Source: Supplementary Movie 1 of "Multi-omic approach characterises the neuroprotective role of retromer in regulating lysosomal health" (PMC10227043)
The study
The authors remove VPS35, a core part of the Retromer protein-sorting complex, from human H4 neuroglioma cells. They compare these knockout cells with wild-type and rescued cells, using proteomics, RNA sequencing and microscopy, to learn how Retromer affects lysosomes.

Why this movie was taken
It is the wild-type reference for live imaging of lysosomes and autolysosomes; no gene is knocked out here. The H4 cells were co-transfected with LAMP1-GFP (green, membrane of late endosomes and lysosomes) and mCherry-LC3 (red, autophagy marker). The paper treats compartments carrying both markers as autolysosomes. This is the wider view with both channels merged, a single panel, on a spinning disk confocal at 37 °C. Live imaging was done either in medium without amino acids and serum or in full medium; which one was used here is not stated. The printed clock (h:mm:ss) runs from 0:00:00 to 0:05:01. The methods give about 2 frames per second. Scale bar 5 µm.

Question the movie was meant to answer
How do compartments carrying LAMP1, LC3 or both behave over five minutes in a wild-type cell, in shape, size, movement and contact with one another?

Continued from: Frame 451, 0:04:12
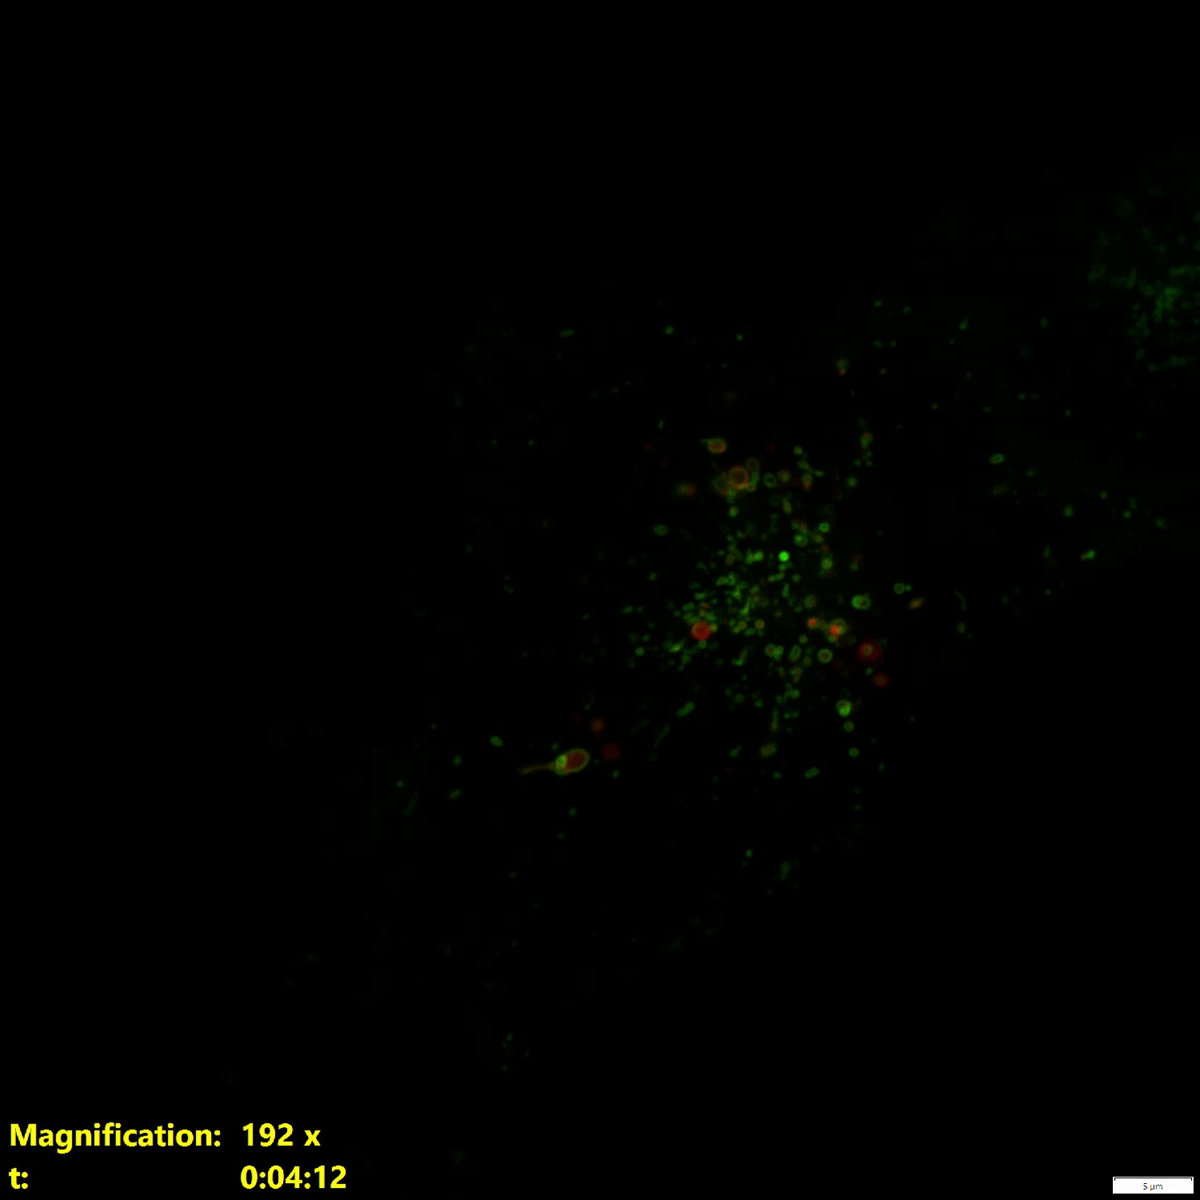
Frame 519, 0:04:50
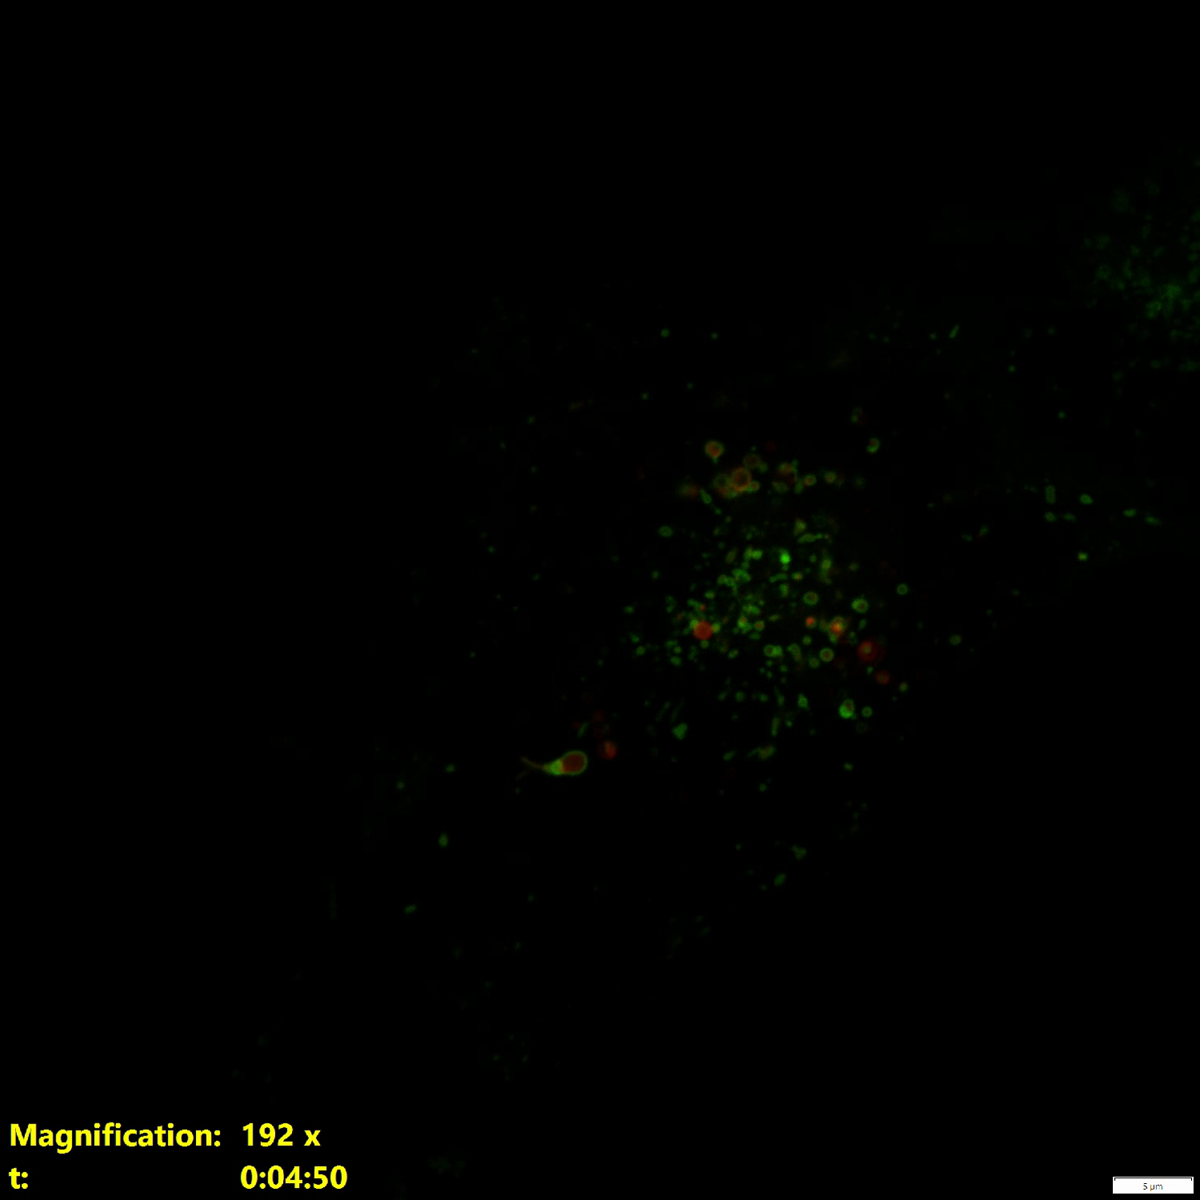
The autolysosome is holding a short, LC3-containing tubule under tension rather than feeding more membrane into it. The extension stays near 2–2.5 µm, with LC3 running along its wider inner part and a thin LAMP1 strand, poor in LC3, continuing beyond. By about 4:40 these two separate into a fork: the LC3-rich prong curves to one side while the strand keeps its old direction, and both remain at 4:50. The tubule has therefore probably branched, or two closely laid extensions have been pulled apart on different tracks. At its base a solid, LAMP1-rich taper is continuous with the rim, which favours pulled-out membrane over a docked lysosome. No fragment is seen leaving.

The shuttling autolysosome nearly halts beside the two adjoining autolysosomes, which remain distinct. At the opposite edge, probably the same small LC3–LAMP1 compartment reverses, moving over 2 µm outward between 4:18 and 4:25 with a LAMP1 strand again in contact behind it. From about 4:34 it runs inward by more than 4 µm, dims and is no longer identifiable by 4:44, probably through focus loss. Small LAMP1 rings shift around the former dumbbell without visible merging: contacts keep changing while the large bodies stay anchored.

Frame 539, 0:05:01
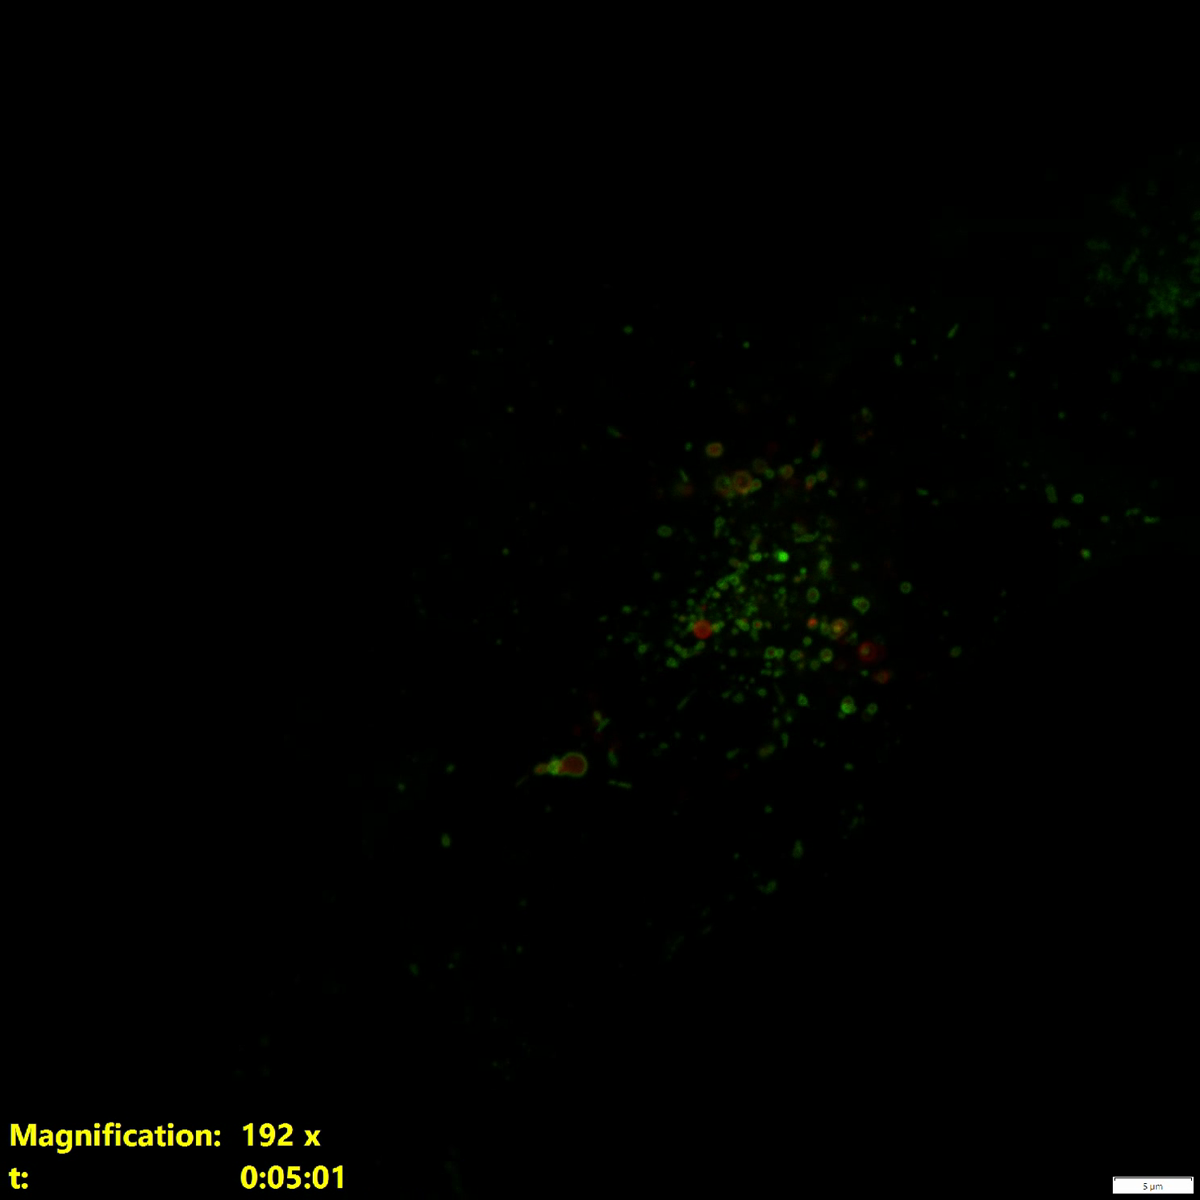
The autolysosome is now drawing its LC3-rich prong back into a swelling. The prong is still about 2 µm long and curved at 4:52; from about 4:54 it shortens and thickens, and by 5:01 it is a bead under 1 µm wide just beyond the LAMP1-rich base, LC3-filled with a faint LAMP1 rim. The main body rounds up. The other branch of the fork, a thin LAMP1 strand with little LC3, stays beyond the bead. The bead is therefore most simply the retracted prong: when hold on its tip is lost, membrane and lumenal content probably pool near the base, as happened when the earlier tubules shortened. A small LC3-positive compartment docked there would look similar only in the last frames. The bead has not separated, so the movie ends without proven scission or reformation.

The neighbouring LC3 body dims and is no longer visible by about 4:59, while LAMP1 rods move through that area. It probably moved or left focus, as no fusion is seen. The shuttling autolysosome and the two adjoining ones stay put and distinct. This wild-type baseline therefore combines anchored bodies, mobile small lysosomes and reversible tubulation.

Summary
This wild-type H4 cell delivers autophagic cargo to lysosomes and keeps remodelling and repositioning the resulting compartments. Small LAMP1 rings and rods crowd into a cluster, probably around the microtubule-organising centre, and move within and beyond it. Larger LC3-filled bodies, many with a LAMP1 rim, mostly stay put. One shuttling autolysosome repeatedly reverses and pivots until it stops beside two others, as alternating or weakly engaged motors would produce.

One anchored autolysosome extends a LAMP1 tubule from about 6 µm to roughly 12 µm by 1:16. The tubule recoils at 1:26–1:28, regrows, recoils again at 2:07–2:09 and is gone by 2:21. A second tubule forms toward the cluster by 2:26 and snaps back at 2:46–2:48 while the outward one lengthens; that one snaps back at 3:18. From about 3:46 the extension is rich in LC3; it is forked by 4:40, and its LC3 prong shortens into a bead by 5:01. Motor pulling against membrane tension probably drives these cycles; no motor or microtubule is labelled, and neither scission nor completed lysosome reformation is proven.

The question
The movie answers this partly. Shape and movement are clear: LC3-filled bodies with LAMP1 rims reach about 1.5 µm and mostly hold position, whereas most LAMP1-only compartments are smaller and more mobile. Tubulation and its reversal show at 0:00, 0:46, 1:16, 2:09, 2:21, 2:56 and 3:18. A small double-positive compartment travels near 1 µm/s around 2:34–2:56. Bodies lacking a visible rim cannot be classed confidently. Contact is frequent, but complete fusion is not resolved: two adjoining autolysosomes still have separate rims at 3:46, rods touch and leave, and two LAMP1 rings that meet at about 2:05 probably part again by 2:20. One focal plane, one main cell and unstated nutrient conditions limit what this baseline can represent.

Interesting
First, tubules repeatedly snap back within one to two seconds, at about 2 to more than 3 µm/s, and a LAMP1-rich bulge often follows at the base. The LAMP1 beads beyond the first recoil had already reached the tip before it and did not move. Tip release with membrane return is likely (moderate confidence), so long tubules need not yield new lysosomes. In other cells, spring-back without budding was seen when VPS34 was inhibited, while control tubules budded off [PMC4585463]. Imaging microtubules and KIF5B, with volumetric tracking of the tip, would separate release from scission.

Second, LAMP1 concentrates on one side of both the shuttling and the tubulating autolysosomes, and in the latter it shifts as the pulling side changes (2:21–2:56). This could be a mobile membrane reserve or domain, or a docked lysosome; confidence is low to moderate. FRAP between cap and rim, plus correlative electron microscopy, would test continuity.

Third, LC3 is barely detectable in the long, thin tubule but clear in the stub at 2:09, the outward stub at 2:24–2:32 and the extension after 3:46, where it matches LAMP1. Lumenal content, possibly mCherry freed from LC3, may enter only short or wide tubules (moderate confidence); an attached LC3-positive compartment is the main alternative for the last case. Photoactivating LC3 in the body, with a preloaded lumenal dextran, would distinguish these. Repeating all three tests in VPS35-knockout cells would show whether Retromer matters.

